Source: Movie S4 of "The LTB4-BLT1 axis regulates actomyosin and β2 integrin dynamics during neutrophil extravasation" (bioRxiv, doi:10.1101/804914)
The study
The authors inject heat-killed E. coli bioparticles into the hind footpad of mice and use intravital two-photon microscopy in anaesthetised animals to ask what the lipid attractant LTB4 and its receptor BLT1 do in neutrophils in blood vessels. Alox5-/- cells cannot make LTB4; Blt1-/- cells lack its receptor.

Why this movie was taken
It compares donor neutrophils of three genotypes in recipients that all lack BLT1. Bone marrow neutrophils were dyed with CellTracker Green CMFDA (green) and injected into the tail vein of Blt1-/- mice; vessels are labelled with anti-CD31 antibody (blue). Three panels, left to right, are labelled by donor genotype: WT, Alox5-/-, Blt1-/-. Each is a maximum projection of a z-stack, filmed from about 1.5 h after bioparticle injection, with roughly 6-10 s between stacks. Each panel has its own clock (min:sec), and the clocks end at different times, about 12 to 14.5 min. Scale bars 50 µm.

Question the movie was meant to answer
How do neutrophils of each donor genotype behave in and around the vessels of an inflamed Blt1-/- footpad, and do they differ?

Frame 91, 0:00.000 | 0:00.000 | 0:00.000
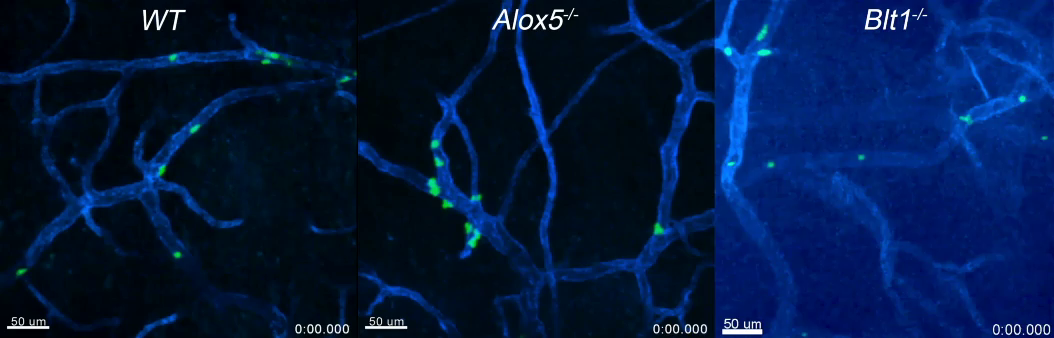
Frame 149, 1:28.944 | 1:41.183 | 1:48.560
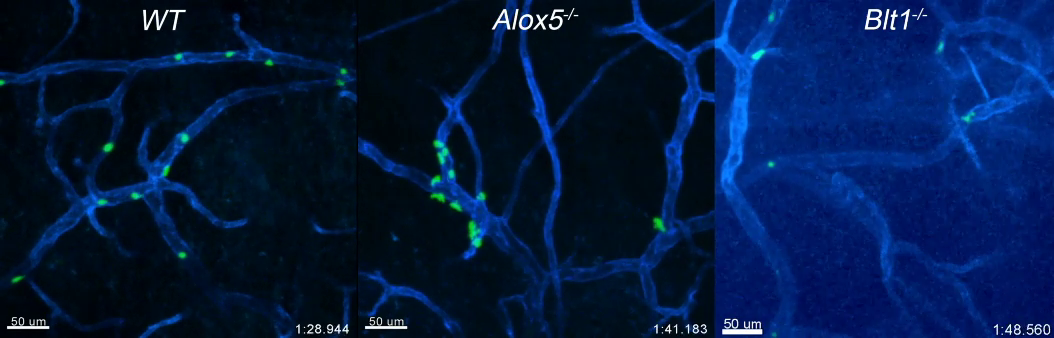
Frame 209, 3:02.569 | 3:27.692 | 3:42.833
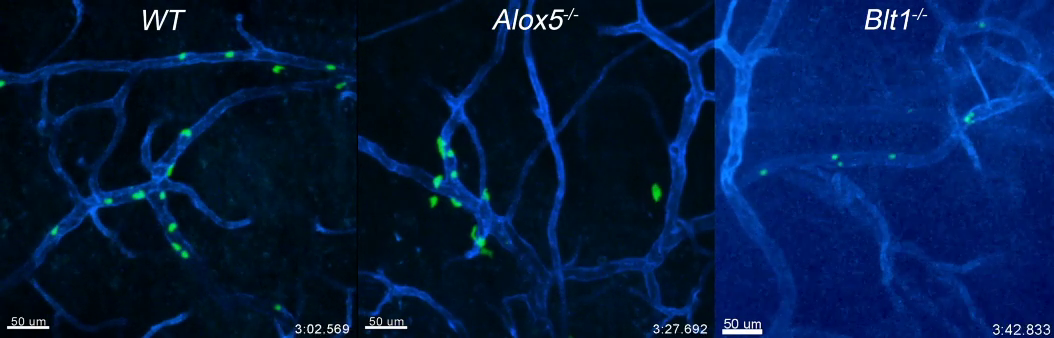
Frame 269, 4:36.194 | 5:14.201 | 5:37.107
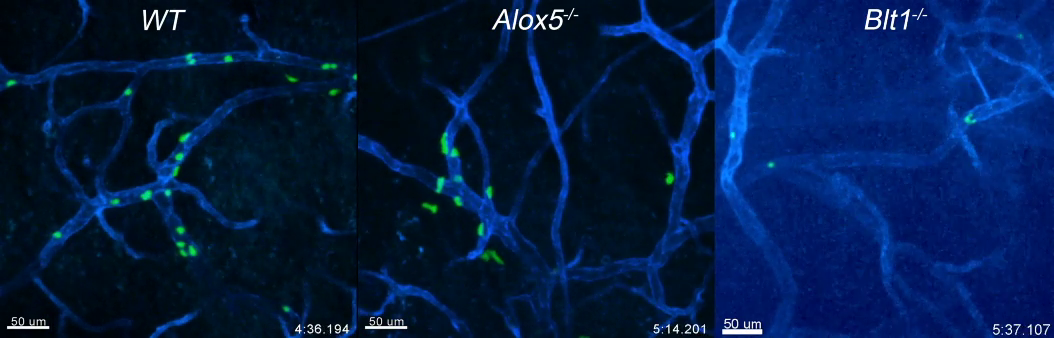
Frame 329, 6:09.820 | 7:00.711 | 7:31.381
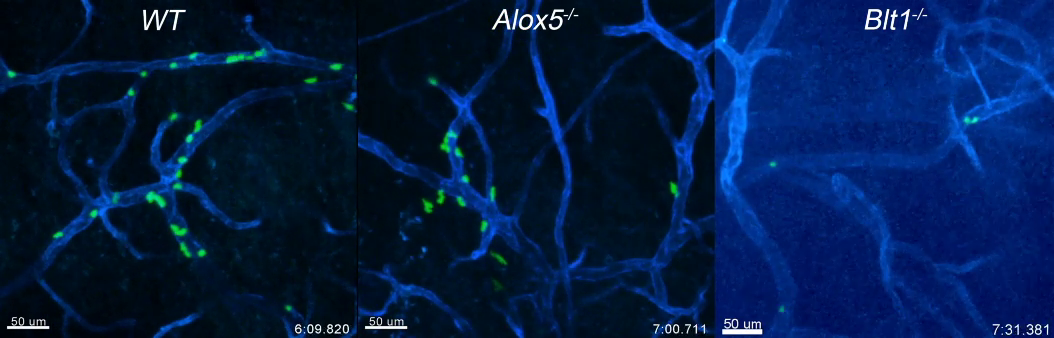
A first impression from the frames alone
The Alox5-/- cluster seems to turn over: early cells drain into tissue and later cells refill the same segment. Seen: the segment is densely occupied at 0:00 and looks sparser by about 6:30-7:20 as several cells lie in adjacent tissue. It then fills again from about 9:00 until the end. Exits occur on both sides of the vessel. Inference: the segment may be a reusable capture and exit hotspot rather than a static clump, with properties that outlast its occupants. Because these donors make no LTB4, refilling argues against donor-to-donor LTB4 relay as a necessary cause. Depth drift could change the apparent counts.

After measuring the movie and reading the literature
Neutrophils leave a vessel stretch and newcomers refill
In one inflamed mouse footpad, white blood cells that cannot make the attractant LTB4 left one stretch of vessel for the tissue, and after about eight minutes fresh cells stuck along the same stretch, but not at the exact spots where the earlier cells had left.

The turnover is real, but two things speak against the larger idea. Newcomers do not settle where earlier cells left, and no other movie clearly repeats the pattern.

In this one field, a group of branching vessels begins crowded with Alox5-/- donor neutrophils, loses about half of them to the tissue, and fills again. After the sideways drift is removed, cells lying on the vessel fall from 8.7 to 4-5 at 8.0-8.5 min, then rise to 11.7 at 12.8 min, while cells beside it climb from none to about seven. The fall and the rise appear in 18 of 18 choices of threshold and mask, with steady focus. The low point comes about a minute later than the reader thought.

These are largely different cells. About seven of the nine or ten starting cells go out, on both sides; at least one stays. From 8:36 ten new tracks begin inside the vessel. Six of ten start too far from any other cell to have crawled there, so the blood brought them; four may be touching cells coming apart. A burst at 10:44-10:49 is plain by eye.

Is it a reusable hotspot? At the scale of a venule, loosely: 10 of 12 later luminal arrivals in the panel are here, on about 30% of its vessel area. At the scale of an exit point, no support: one of ten newcomers settled within 15 px of an earlier exit, where chance gives a third, and the test had good power for strong reuse. Uneven supply explains the lull: three, three and ten new tracks in successive thirds. Whether this venule captures more, or simply carries more donors, cannot be told, because donor flow is not measured. No cause was tested; nothing marks the wall or its neighbours.

The LTB4 argument is right but limited. These donors cannot relay LTB4 among themselves; the host can still make it, and its neutrophils are unlabelled. The paper already says so. Fig. 1H shows a late still of this field and Fig. 1I-K pools behaviours without a time course.

WT donors in the same hosts fill steadily; one S3 vessel weakly drains and partly recovers; Blt1-/- donors, and Alox5-/- donors in Alox5-/- hosts, form no such cluster.

Serial exit at preferred sites is known in living mice (PMC6456621, PMC9672103) and as two waves in vitro (PMC10407253). What is left is one counted example with LTB4-deficient donors. Measuring arrests per passing donor over several fields would decide the rest. I rate it real, ordinary and of modest interest.

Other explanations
1. Uneven supply of donors: new luminal tracks in the region number 3 (0-4.2 min), 3 (4.2-8.4 min) and 10 (8.4-13 min), and most of the early ones start within 5-9 px of another cell, so may be splits. Few arrivals while cells exit explains the lull without any change in the wall. Probably sets the timing, about 65%.
2. Flow routing: this venule may simply carry most donors; other vessel area may be little perfused by them. Donor flux not measured. About 40% as a main contributor, and compatible with 1.
3. Reused or primed exit points: the settling test speaks against a strong form. About 7%.
4. Depth or lateral drift: lateral corrected, focus steady. Below 5%. Blue specks in tissue at left do brighten (22 to 52), cause unknown.
5. Tissue cells returning: all 6 clear newcomers start 19-35 px from any tissue cell; below 5% for these, not excluded for the other 4 by this criterion alone.
6. Projection: cells above or below the vessel count as on it. This may shift absolute numbers, not the lateral exits or sudden arrivals.

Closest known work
Nearest, opened: PMC6456621 (Hyun 2019). Intravital two-photon; hotspots defined by at least three consecutive neutrophils at one site, one or two per 100 µm of venule, reused in early inflammation. Same: serial use of a local venule. Differs: host LysM-GFP cells in cremaster and precise exit points; here only venule scale, with a lull, and point reuse not found.
Opened: PMC10407253 (Grönloh 2023). In vitro, most first-wave neutrophils cross within 5 min and second-wave cells lie nearer them than random. Same two-wave idea; here the nearness test was negative.
Opened: PMC9672103 (2022). Hotspots beside mast cells, commonly more than 3 consecutive cells.
Abstracts only: PMC10378177, PMC8437435, PMC10503216.
Left as new: one example with LTB4-deficient donors in a Blt1-/- host, with counts.

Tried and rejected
Filled vessel mask swallowed the gap between branches; replaced by an unfilled one. Exit-point reuse: tested, then checked for power; negative. Nearness to the initial cells: also no enrichment (15.2 vs 15.2 px). Off-vessel areas in S2 not used. A counted exit tally from automatic tracks alone was rejected because touching cells swap identity.

